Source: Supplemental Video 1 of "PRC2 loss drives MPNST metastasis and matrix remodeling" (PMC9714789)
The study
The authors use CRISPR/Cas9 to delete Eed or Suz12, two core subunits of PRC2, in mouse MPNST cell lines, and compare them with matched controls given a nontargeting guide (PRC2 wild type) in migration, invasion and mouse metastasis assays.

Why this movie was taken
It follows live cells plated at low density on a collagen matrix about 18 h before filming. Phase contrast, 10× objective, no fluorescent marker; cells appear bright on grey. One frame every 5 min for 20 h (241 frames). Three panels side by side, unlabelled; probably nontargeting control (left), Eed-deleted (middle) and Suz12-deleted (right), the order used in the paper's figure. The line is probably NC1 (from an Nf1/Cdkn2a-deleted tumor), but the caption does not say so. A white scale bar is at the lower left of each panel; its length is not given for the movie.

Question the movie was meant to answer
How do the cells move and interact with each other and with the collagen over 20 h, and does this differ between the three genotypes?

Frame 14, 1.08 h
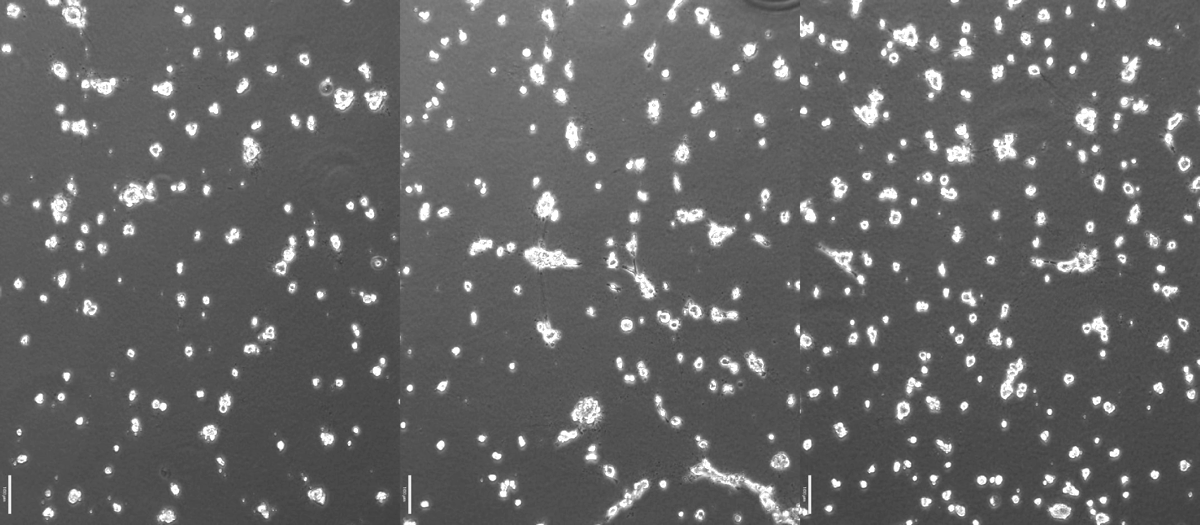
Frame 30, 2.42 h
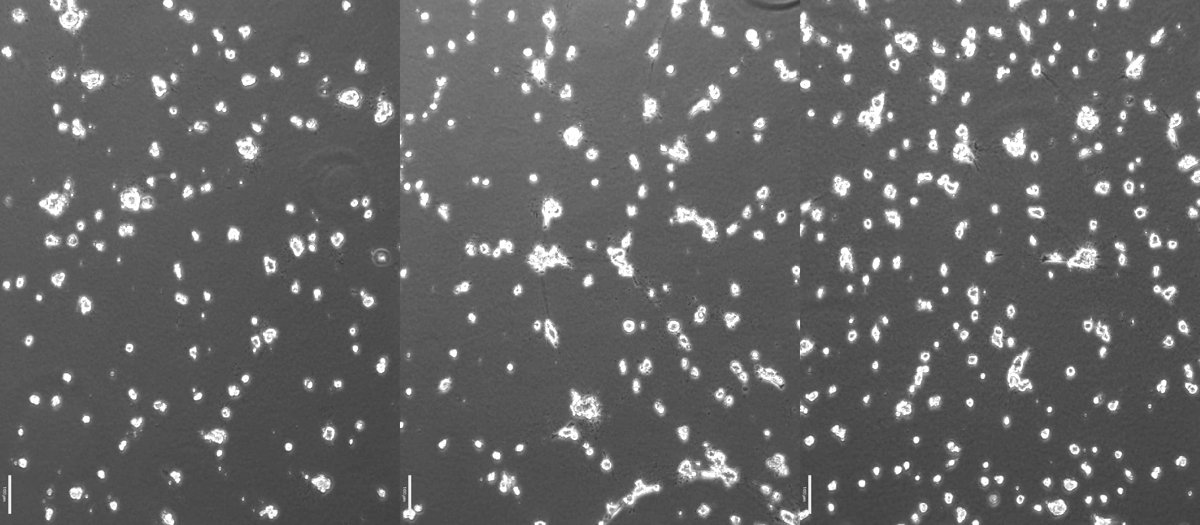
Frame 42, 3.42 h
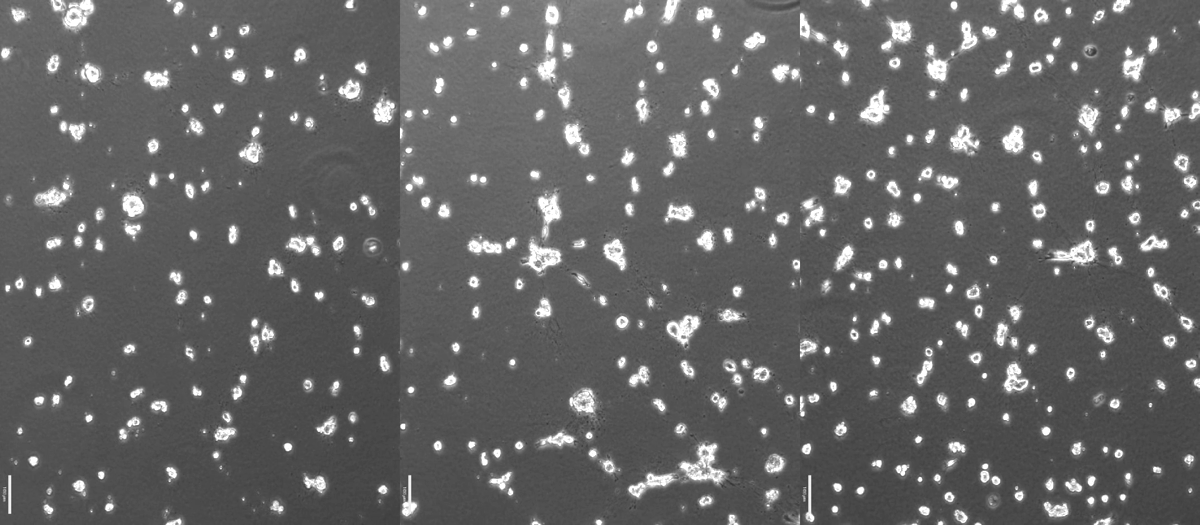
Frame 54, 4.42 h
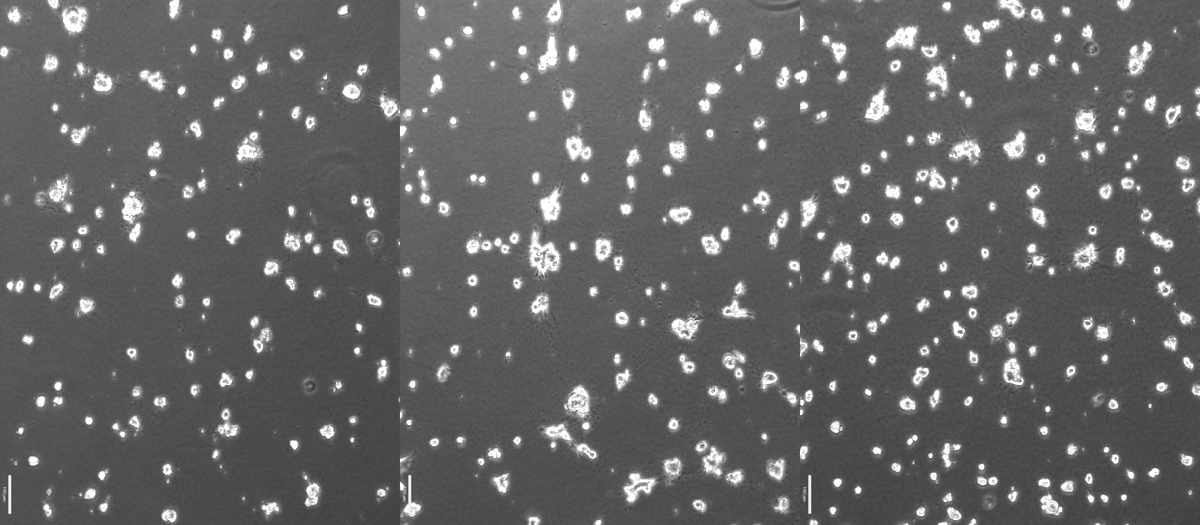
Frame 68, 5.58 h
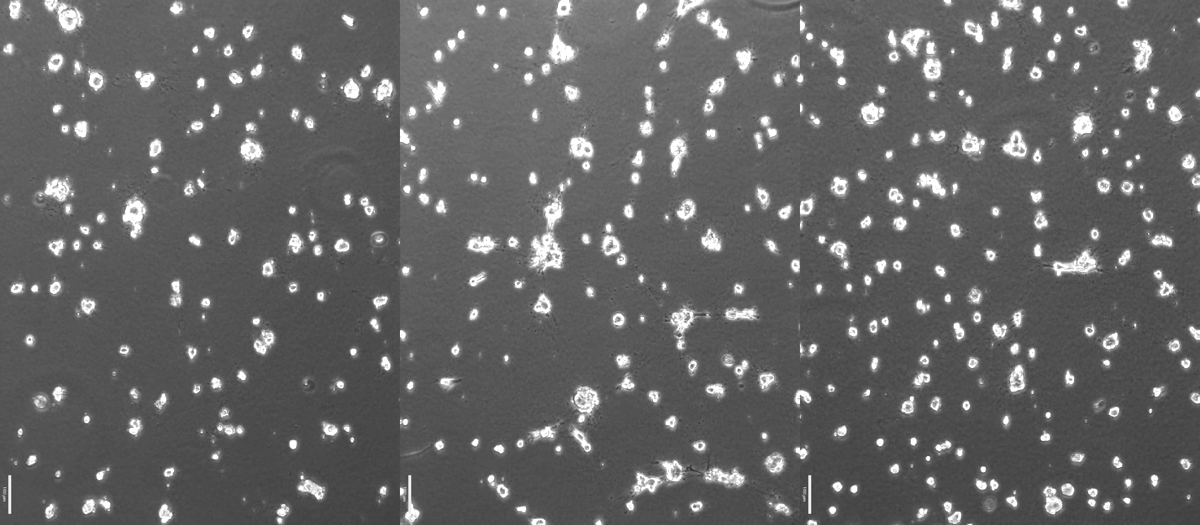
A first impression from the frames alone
The travelling group may follow a track that it stretched and marked itself about six hours earlier. Seen: at about 1.1-1.7 h the group that later travels is stretched along this diagonal. By 2.4-3.4 h it has recoiled into a compact body, leaving fine dark specks and streaks along the line. It then sits near one place for hours and, from about 8.4 h, moves out along nearly the same line. The notes describe reuse of the path but do not trace its origin to this early stretch. Inference: collagen strained plastically, or adhesive remnants deposited, during one stretch and recoil could bias a migration hours later, giving the group a memory held in the matrix. Alternatives are alignment cast into the gel before filming (a faint line may already be present at 0 h) or persistent thin cell processes.

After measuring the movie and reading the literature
A tumor cell cluster shuttles along one line
In the presumed Eed-deleted field, one followed tumor cell group passed along the same short line three times in 20 hours, but the film cannot show that the group's own first stretch made that line or that the line steered it.

What cannot be tested comes first. Whether the stretch made the line, and whether the line steers cells, needs collagen and membrane images from before the first passage and a cut between passages. The movie has neither, and there is no independent replicate: Movie 2 is a crop that excludes the group.

What is seen is path reuse, in one group and three of three passages. The group begins at the lower right end of a diagonal, joins a pair of cells as it stretches, and contracts up-left by about 2.7 h. It waits five to six hours, then returns to where it began. Sixty percent of the ground newly entered had been covered by its early outline; 2 of 72 rotations match as well, itself included. The first reader missed a further passage: after contact with the spiky cluster a group separates and, from about 15 to 18.5 h, moves back up the same line. Mean offsets are within about 3 px; drift is at most about 2 px.

The evidence that the stretch created the line is weak. The group was already elongated near that axis in the first frame. Specks and streaks are plain once the corridor is vacated, but only 8-15% of it was visible before, and the one well exposed gap already had dark marks or processes. Specks also remain at the resting site, so they record occupancy.

Do other clusters reuse their ground? My first test could not see even this group's return, so I withdraw its negative. A test that does see it (6 of 6 steps) finds a modest bias in other clusters of the same panel: mean percentile 0.598, 33 of 53 steps above one half. The left panel shows none and the right is uncertain, with overlapping intervals, so no genotype effect is shown. A fixed line, confinement or tension would give the same bias.

Attraction remains a rival: the outward journey ends at a neighbor, as the authors describe for these cells. It explains the third passage less well.

My best reading, at about even odds, is an existing or tensioned line along which the group shuttles, perhaps reinforced by its passages. Figure 2D appears to plot this path as a doubled track, undiscussed; Supplemental Figure 3 gives only distance and speed. Single-cell footprint memory is the nearest published result; trail following, membranous tracks and collagen plasticity are also known. What is left is one clear multicellular example without a mechanism.

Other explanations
1. The group's own early stretch made the track, by strained collagen or adhesive remnants, and steered the return. About 25%. For: specks and streaks are plain once the corridor is vacated and last until the return; own-path bias in 6 of 6 scored steps of this group, each above 0.9, and modestly in other clusters of the panel. Against: orientation and some marks precede the stretch; no visible baseline; specks also remain at the resting site, so they mark occupancy. A fixed line, confinement or tether would give the same bias.
2. Attraction or tension between groups at the two ends, without memory. About 20%. For: the outward path ends at the spiky cluster and in contact with it; a small cell on the line joins just before departure; the authors describe cells migrating toward each other. Against: the third passage leaves the large neighbor and heads to small cells. The neighbor term is weak in this panel (0.19, -0.41 to 0.87), but that does not exclude attraction in one case.
3. Chance or a bounded random walk. About 5%. One selected case; three passages on one narrow line make it unlikely.
4. Drift or tracking error. Excluded for the 50 px journeys.

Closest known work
PMC8257581 (opened, passages), the nearest: single MDCK cells on fibronectin patterns oscillate over ground they marked; causation tested with conditioned substrates. Same: there-and-back over visited ground. Differs: single epithelial cells, 1D/2D patterns. Left as new: one multicellular sarcoma group on collagen, mechanism untested.
PMC7190671 (opened, passages): HT1080 cells follow exosome trails in 2D and collagen. Differs: mainly leader-follower, labelled vesicles.
PMC10431708 (opened, passages): fibroblast membranous tracks, stable for days, steer cancer cells. Differs: another cell type reads them.
PMC8115695 (opened, passages): collective back-and-forth motion plastically remodels collagen, which directs later motion. Differs: embedded organoid branches.
PMC9289519 (opened, passages): review; clusters migrate persistently on viscoelastic collagen. No self-retraced track in the passages read.
PMC10483614 (opened, passages): spheroid aggregation attributed to diffusible factors; supports rival 2.
PMC5635002 (not opened, abstract): cell traction irreversibly remodels collagen.

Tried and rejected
CORRECTION: my first report said other clusters show no return bias, from the 3 h lag test. That test fails its own positive control: this group's 4 scored steps average about -0.9 (derived from the with and without means), that is, persistent motion. Its null results do not count. Its weak axial preference in the middle panel without the group (absolute cosine 0.72, 0.65-0.79, chance 0.64) is only suggestive.
Replacement: percentile of the true direction for landing on the cluster's own past ground. Positive control: this group's 6 steps all exceed 0.9. Middle panel without the group 0.598 (0.524-0.671), 53 steps, 29 locations; left 0.507 (0.40-0.63), 26 steps; right 0.575 (0.47-0.67), 33 steps. The intervals overlap, so no genotype difference is shown. Only steps of 15 px or more in objects that keep their size are scored, windows overlap, and confinement is not removed.
Other tests: any-cell past ground, +0.08 in the middle (-0.004 to 0.164), +0.11 right (0.017 to 0.208), left inconclusive. With neighbors modelled, own-past coefficient 1.69 middle (-0.08 to 3.66, group included), 1.41 right (0.05 to 2.91), -0.27 left (-1.86 to 1.31). A neighbor-controlled model without the group was not run.
Absence of a line before the stretch: rejected, corridor covered. Movie 2 as a replicate: rejected.

